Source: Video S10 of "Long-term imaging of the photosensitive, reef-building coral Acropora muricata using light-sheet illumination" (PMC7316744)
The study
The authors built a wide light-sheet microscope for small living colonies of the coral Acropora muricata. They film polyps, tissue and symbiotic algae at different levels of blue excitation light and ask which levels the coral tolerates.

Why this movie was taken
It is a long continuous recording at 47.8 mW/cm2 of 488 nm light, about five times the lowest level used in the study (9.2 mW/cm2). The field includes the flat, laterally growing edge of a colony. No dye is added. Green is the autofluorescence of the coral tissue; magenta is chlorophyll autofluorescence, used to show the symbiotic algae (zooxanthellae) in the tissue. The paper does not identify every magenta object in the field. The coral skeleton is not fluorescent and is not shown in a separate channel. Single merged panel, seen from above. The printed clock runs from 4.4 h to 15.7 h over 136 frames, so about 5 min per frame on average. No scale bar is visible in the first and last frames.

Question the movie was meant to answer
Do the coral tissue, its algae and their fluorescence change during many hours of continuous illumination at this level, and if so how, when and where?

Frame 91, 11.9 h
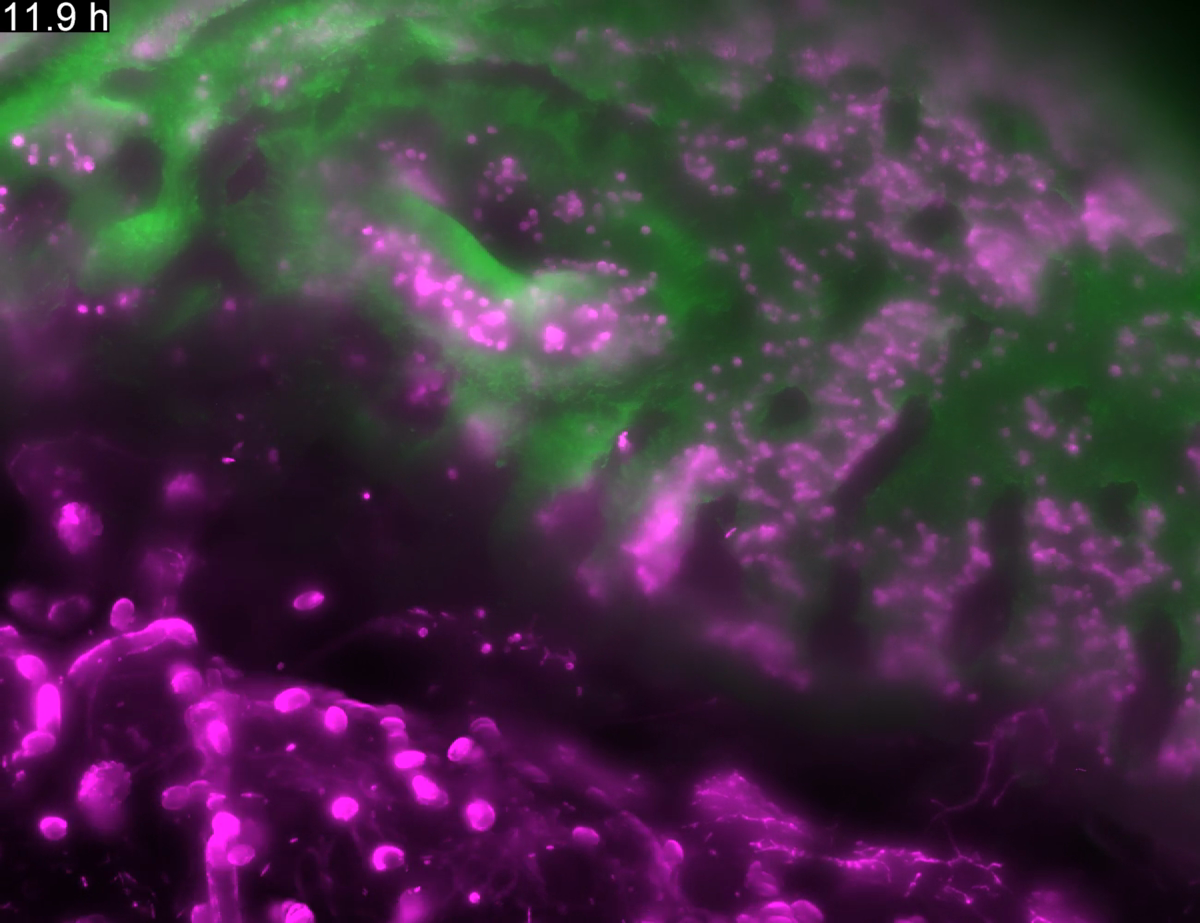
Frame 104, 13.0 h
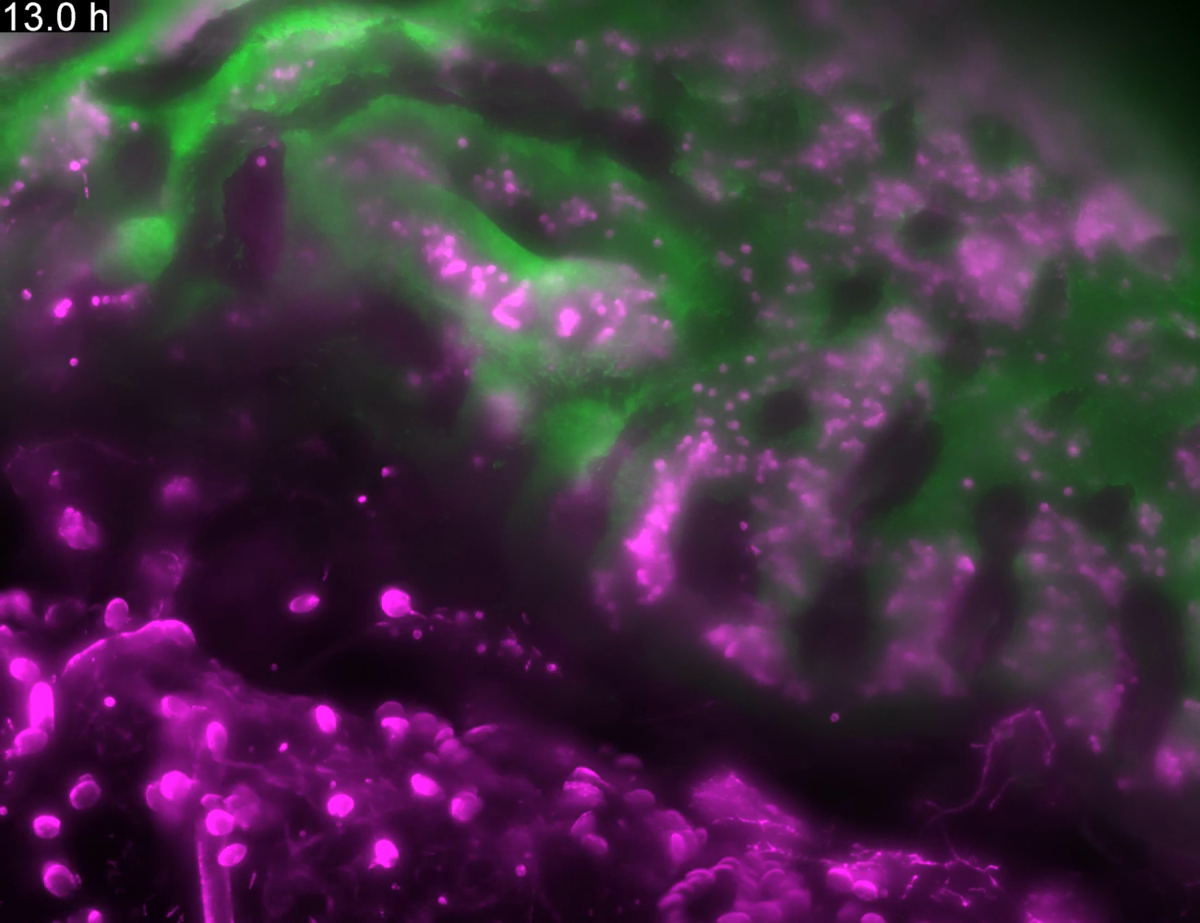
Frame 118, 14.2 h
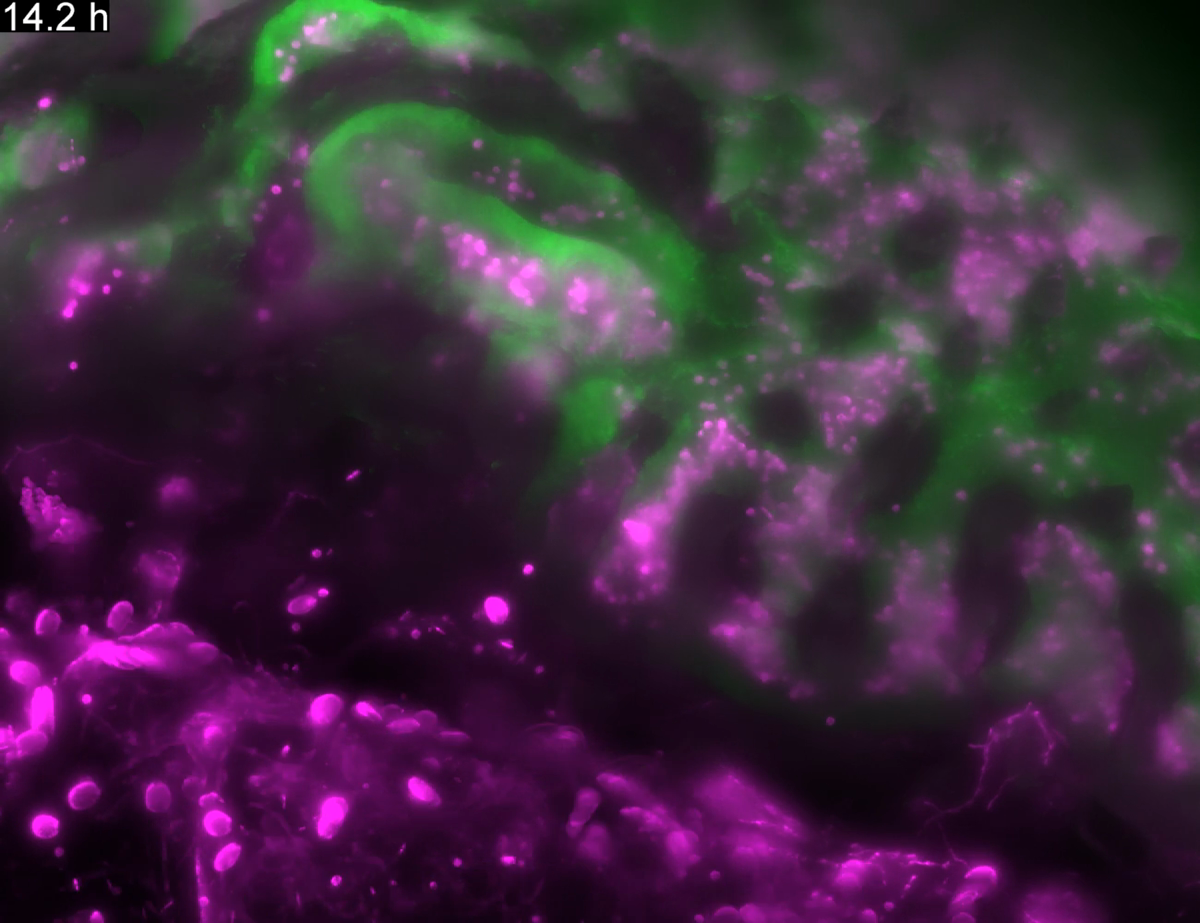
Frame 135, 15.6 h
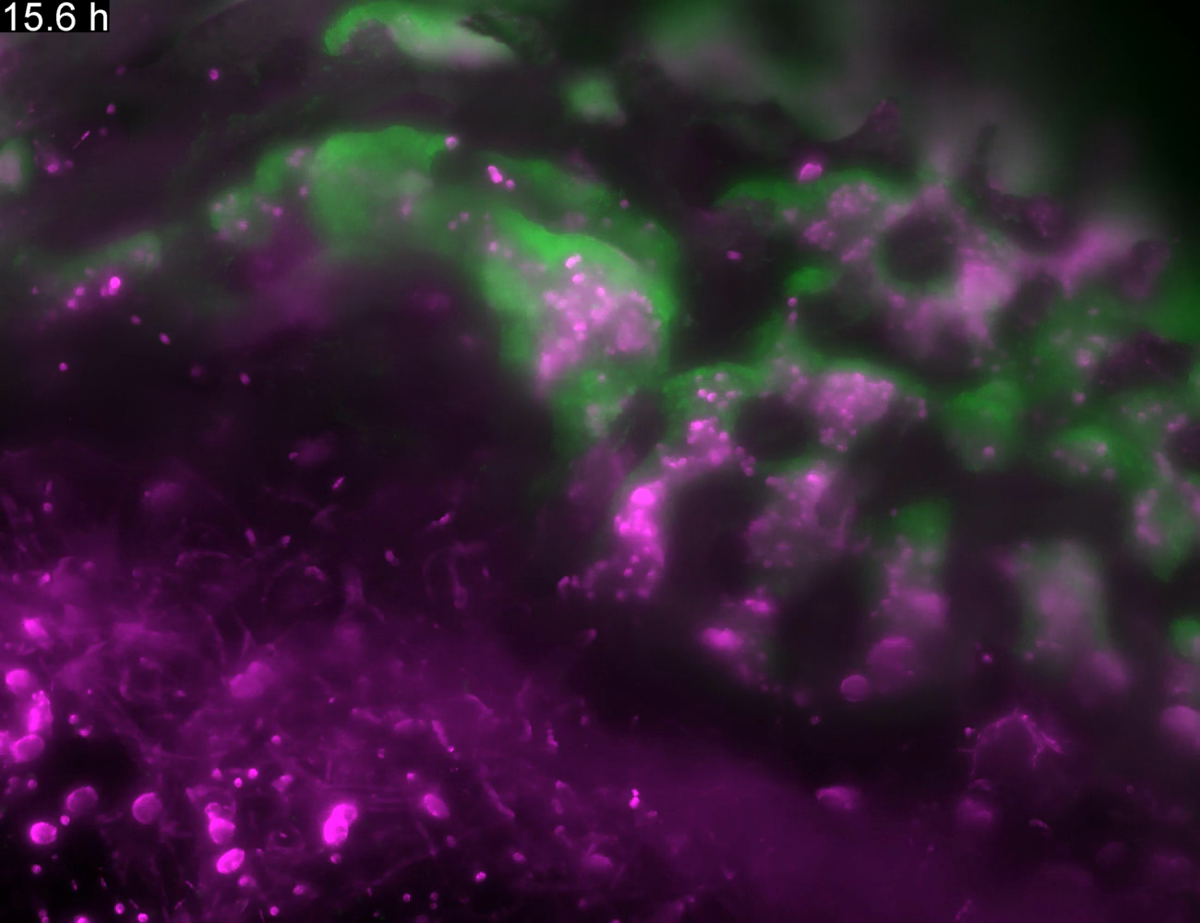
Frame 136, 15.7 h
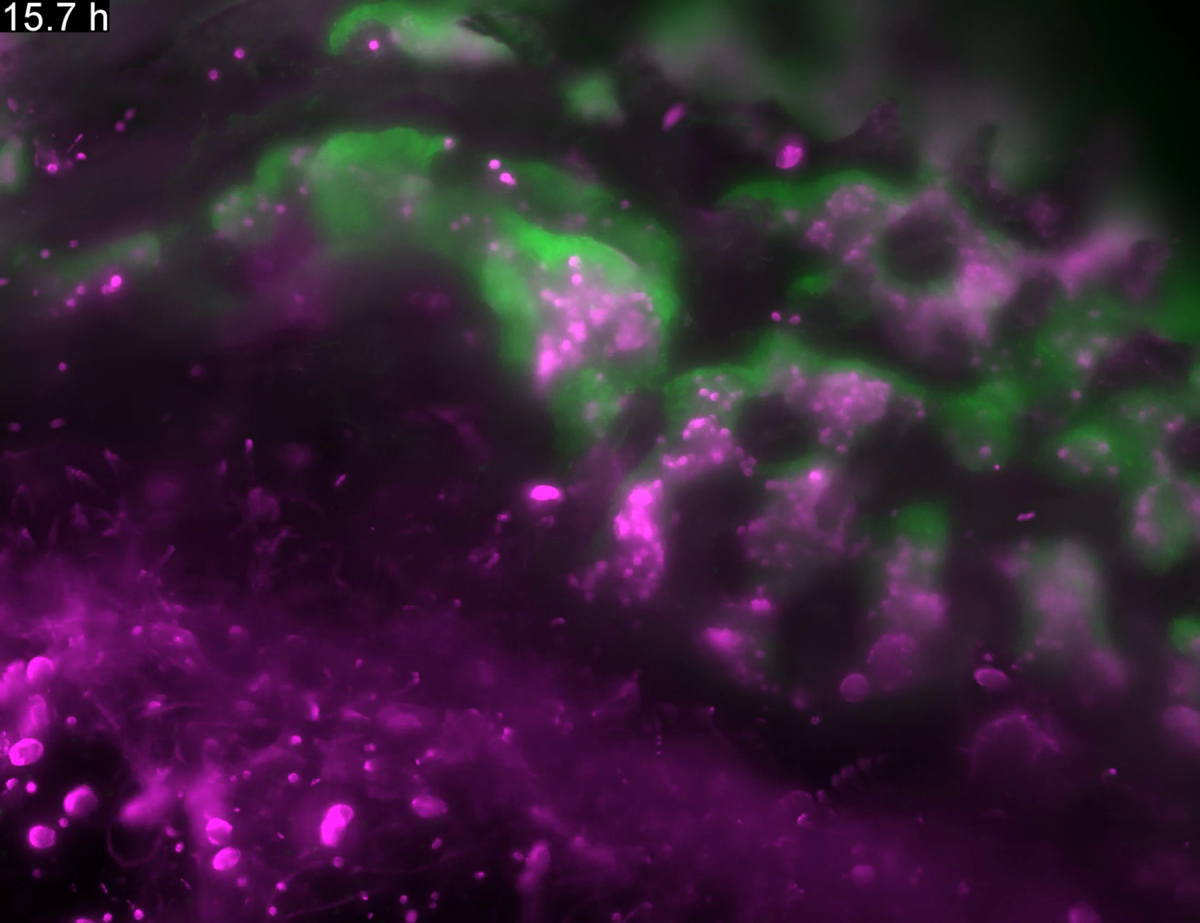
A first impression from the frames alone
The host sheet opens and breaks into islands while chlorophyll-bearing zooxanthellae are still inside it. Seen: gaps widen from about 3% of the sheet at 11.9 h to about 30% at 15.6 h, with no single sudden break. The remaining islands and bridges still hold chlorophyll-positive algae. Known: the usual picture of light stress is algae leaving or losing pigment from a persisting animal tissue. Inference: here the animal sheet fails before the algal population is gone, which looks more like tissue sloughing or coenosarc severing than classical bleaching. Earlier partial fading is not excluded, because marginal algae become fewer, dimmer and blurrier. Light as the cause is unproven without a dark control in this field.

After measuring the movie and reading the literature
Overlit coral tissue tears while holding its algae
In one coral field under damaging blue light, the tissue sheet opens into widening holes at fixed places (11 of 11 early holes grew) while the remaining tissue, taken as a whole, keeps about the same number of visible algae per unit area.

A reef coral is a thin animal sheet over skeleton, with algae inside its cells. Light stress is often described as loss of algae from a persisting animal. The first reader noticed that here the sheet opens while algae are still in it.

What cannot be tested comes first. This is one movie, without a dark control, a skeleton channel or a measure of cell or photosystem death. The cause and the order of damage are therefore not shown by it.

What is seen: dark fraction in a fixed region grows from 2% at 9.0 h to 9% at 11.9 h and 43% at 15.7 h, with values that depend on threshold. All 11 of 11 early holes grow, at fixed sites. Growth starts near 9-9.6 h, earlier than stated. Remaining tissue keeps its green, so this is not simple bleaching. 'Islands' is not supported as worded: one net-like piece holds nearly all remaining tissue, with one small separate piece.

Algal density in the whole remaining sheet is unchanged from frame 91 to 136: ratio 1.02, interval 0.86-1.22. Three results go the other way. Density fell 12% before the main opening, a fall that blur of the measured size can produce. At the margin it fell 21%, with an interval that includes no change (0.53-1.06), while inland it did not fall. A strict spot threshold gives a 13% fall. So a strong general loss of algae before the gaps is not seen, and loss at the margin stays possible. The other proposed refutation, a sunken sheet, is unlikely: frames are maximum projections of stacks and the authors saw bare skeleton in the gaps of another field.

The reader's inference is partly supported. Algae are present, but their chlorophyll signal had more than doubled by 7.7 h, before tearing, and a surge also accompanies light bleaching in Pocillopora. Damage to the algae may come first. Whether edges retract or dissolve is unsettled, because the motion test was weak.

The event is the paper's own result: its text and Fig. 5 report rupture from 9 to 14 h in this movie, followed by death, and Fig. S4C shows zero growth in three of three high-light samples. The addition is the algal count during rupture. The nearest paper opened, PMC4785229, found near-complete algal loss in 8 h of strong light, but in another species and preparation. Tissue loss with algae still inside is a known kind of coral death (established knowledge). Modest interest.

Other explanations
1. Algae lost or damaged first, then the sheet breaks (15% for loss; damage first is open). For: density ratio 0.88 from frame 63 to 91; margin ratio 0.79 to 136; early holes (91-118) opened where spots were sparser (8.5 against 12.9, p = 0.01). Against: blur of the measured size predicts the early fall; inland density does not fall; the three other hole tests show no difference (p = 0.17, 0.44, 0.63).

2. Sheet intact but out of focus or outside the stack (6%). For: real loss of sharpness. Against: maximum projection, clear hole edges, skeleton in Fig. 6A, death of replicates. Local exit from the scanned range is not excluded.

3. Patchy bleaching of green (3%). Against: green is kept outside holes.

4. Organised polyp bail-out (under 5%). For: thinning and severing of connecting tissue is part of bail-out in pocilloporids. Against: no polyp released in the movie; the fragments died.

5. Damage by the outside organisms at lower left (about 5%). For: they spread late. Against: holes open across the sheet from about 9 h.

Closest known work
PMC7316744 (source, opened): same movie, same rupture. New here: gap curve, fixed sites, and algal density in the remaining tissue.

PMC4785229 (opened at passages): Pocillopora damicornis micropropagates at 2,500 umol/m2/s for 8 h lost nearly all zooxanthellae, with a chlorophyll surge. Same: hours of strong light and a surge. Differs: there the algae go; here, at 1,948 umol/m2/s of 488 nm light, the sheet tears with algae inside. Species, preparation and light differ, so the contrast is not a test. It also describes coenosarc thinning and severing under high salinity.

PMC4847765 (opened at passages): Aiptasia under heat or high light loses algae mainly by expulsion; host-cell detachment matters in cold shock.

PMC6396749 (opened at passages): host tissue damage and necrosis in heat-stressed Acropora hyacinthus; heat, not light.

PMC8466926 (opened at passages): polyp bail-out with loss of coloniality.

PMC5816741 (search abstract only): Galaxea under heat, bleaching and tissue lysis observed at 10 h and 18 h.

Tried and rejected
Global-threshold mask: confused by shading at the margin, replaced by a local threshold. A check returned nothing and was rerun. Early holes choosing algae-poor tissue: one of four tests, not kept. Edge-motion tracking: weak and not edge-specific. Gap measure in S7 and S12: picks up natural texture. 'Islands': one main piece and one small one remain, not kept. Corrections to my first report: it named an opened movie S3, but the file is S6; and it listed two paper ids that came from no search, now removed.

